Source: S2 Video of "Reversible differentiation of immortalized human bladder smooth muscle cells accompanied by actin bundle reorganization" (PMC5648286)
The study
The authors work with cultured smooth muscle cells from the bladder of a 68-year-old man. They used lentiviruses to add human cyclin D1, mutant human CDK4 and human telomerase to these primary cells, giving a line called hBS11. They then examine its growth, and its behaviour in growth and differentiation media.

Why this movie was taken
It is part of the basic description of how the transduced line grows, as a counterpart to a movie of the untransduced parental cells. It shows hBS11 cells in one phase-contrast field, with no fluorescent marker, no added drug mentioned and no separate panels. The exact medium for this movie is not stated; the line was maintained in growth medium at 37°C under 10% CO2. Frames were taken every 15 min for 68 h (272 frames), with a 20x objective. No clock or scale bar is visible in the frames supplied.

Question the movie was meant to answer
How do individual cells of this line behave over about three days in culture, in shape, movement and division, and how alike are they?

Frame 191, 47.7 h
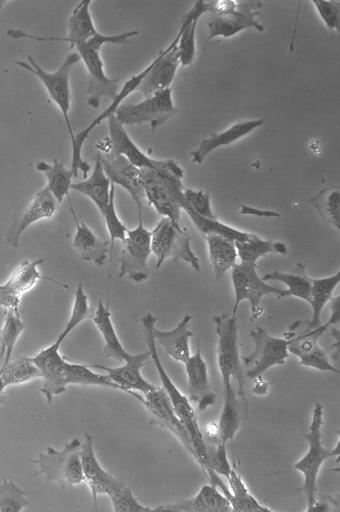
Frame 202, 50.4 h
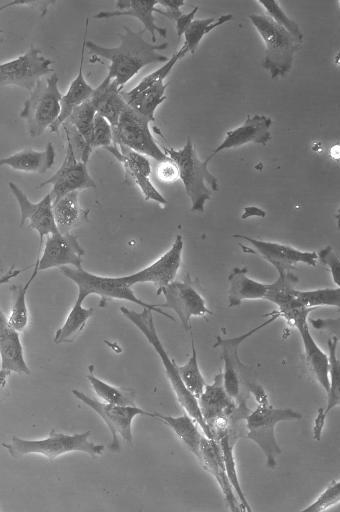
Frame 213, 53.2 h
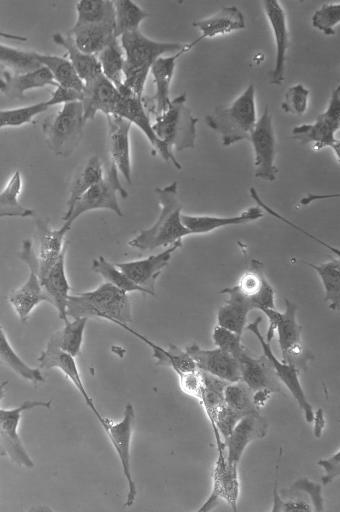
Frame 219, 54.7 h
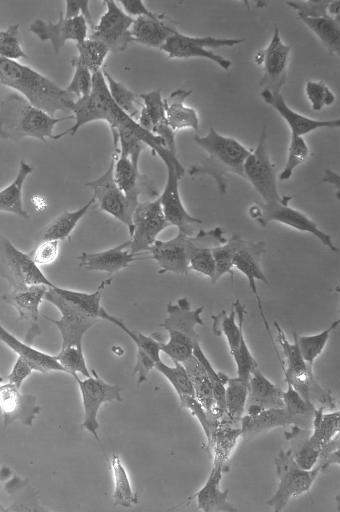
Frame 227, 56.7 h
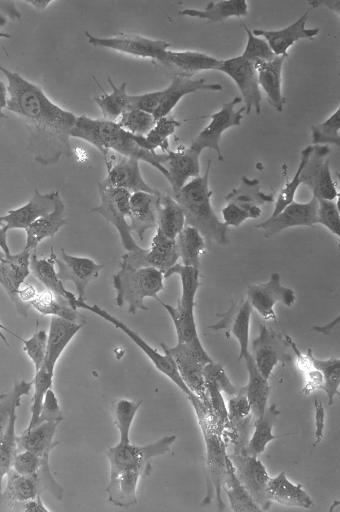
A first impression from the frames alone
One cell aggregate stays over the same patch of surface for about 20 h while the rest of the network reshuffles. The frames show a compact, overlapping, increasingly bright and granular knot at nearly the same place from about 47.7 h to 68.0 h, with some gathering there earlier. Individual cells and chains join and leave it, but the site remains. A small unspread bright body lies on these cells from about 42.7 h and reaches the site by about 46-48 h. Cultured smooth muscle cells are known to form a hill-and-valley pattern when dense. This could be an early hill, begun while bare surface is still plentiful. It could be seeded by tension converging from several chains, by local matrix or by adherent debris. This qualifies the notes' statement that contacts never mature: no aligned bundle forms, but the position of a node persists.

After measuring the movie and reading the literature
A crowded cell clump holds its place
In one growing culture of bladder muscle cells, one crowded knot around a refractile, dead-looking body kept almost the same position for about 20 hours while some of its material came and went, but a single knot cannot show what holds it there or that it is an early muscle-culture "hill".

What holds this clump in place is untested: nothing was perturbed, there are no height or matrix data, and there is one such knot in one movie. What can be said is that it stays. From about 48 h to the end, a patch in the lower middle of the field was covered by cells 87-93% of the time, while the field was about 45% covered. Moving 5-h or 10-h pieces of the movie at random almost never gave so constant a patch, even allowing for choice of place and time (p 0.02 or less). The point picked by eye was less extreme (p=0.07). Nor is the knot the only lasting spot: 8 of 20 overlapping windows of this movie pass the 10-h test. It is the strongest example of a wider tendency.

The first reader's description needs trimming. At first the 'knot' is a V of chains, then a stalk; it is compact only from about 54 h. Its granularity steps up and levels off, without steady brightening.

A refractile body, probably a dead or dying cell though unproven, appears at 41.8 h, is hauled down the field, and reaches the site shortly before it fills. Thereafter its wandering is confined. That order would suit seeding, but neither of two smaller debris items gathered cells, and a second lasting crowd did without a constant body.

My best guess is that cells crowding at a junction slow one another. Motion in the knot was about a third slower than in equally crowded places, and material left gradually. But only 3 of 5 long-occupied sites were unusually slow, so I do not claim a general rule. A strong steady inward pull is unlikely: none was measured, and an artificial pull of 1 px per frame was detected while half of that was not.

Is it an early hill? Smooth muscle hills are well known; the nearest paper opened (PMC10008632) has clusters begin when a dense sheet tears. Here bare surface was plentiful and nothing tore. Stationary sites through which cells move are known in confluent myoblast sheets (PMC10019763). What remains new is one lasting node in a sparse field.

Neither of the two other phase-contrast movies opened showed a clear counterpart, though both hold long-occupied patches. The source paper uses the movie for the cell-cycle time, and the text and figures viewed do not mention the clump. Placing beads or cell remnants in sparse cultures, with z-stacks, would test seeding and layering.

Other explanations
1. Seeding or anchoring by the body or matrix it leaves (about 15%). For: body appears 5-6 h before the clump and reaches the site just before it fills; confined afterwards. Against: carried there by cells; jitters (path 322 px); 0 of 2 other debris items gathered cells (ring occupancy 0.12 and 0.24, field 0.44-0.47), though smaller; weak correlation of body with the rest of the knot (r 0.20 y, 0.51 x). Needs placed beads or remnants: cannot be run.
2. True early hill by contractile convergence (about 10%). For: such hills are known in smooth muscle; converging chains and apparent overlap. Against: no net inward flow (radial/total -0.014, 42nd percentile). Positive control now run: injected inward motion of 1 and 2 px/frame is recovered as -0.89 and -1.85 against 0.09 +/- 0.33 without it; 0.25-0.5 px/frame is not separable from noise. Strong steady convergence is excluded, weak is not. Cover is about half the field and no sheet tears. Needs z-stacks: cannot be run.
3. General persistence of junctions, this being the strongest example (about 29%). For: 8 of 20 windows pass the 10-h null; other movies and (400,160) and (244,128) in this one also hold long-occupied patches. Against a pure chance extreme: scan p 0.02 or less for the last window.
4. Imaging artefact (about 1%): no jumps, repeats or large drift.

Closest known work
PMC10008632 (nearest; opened by keyword passages): smooth muscle cells form hills and 3D clusters on flat dishes, starting from contractile holes in a sheet above a critical density. Same: crowded smooth-muscle clump, dynamic. Differs and left as new: a node lasting about 20 h in a sub-confluent field without a hole, n=1, layering unknown.
PMC10019763 (opened): stationary defects in confluent C2C12 sheets with cells moving through, becoming bilayers. Same: fixed site, moving cells. Differs: confluent nematic sheet, matrix shown.
PMC9617469 (not opened, title and opening only): myoblast condensation guided by stiffness edges; patterned substrate.
Two searches on debris or particles in clumps found no match.

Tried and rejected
First segmentation spoiled by vignetting, replaced by a flat-fielded one. Body masked out: occupancy only falls from 0.886 to 0.858. Strong convergence of flow: not found, with a working positive control at 1 px/frame or more. Low speed as the general mark of long-occupied sites: rejected, 3 of 5 only. The knot as the only persistent site: rejected. Steady brightening: rejected. S8 field-wide speed summary failed (nan), though its percentiles against well-occupied patches were returned; treat them with caution.

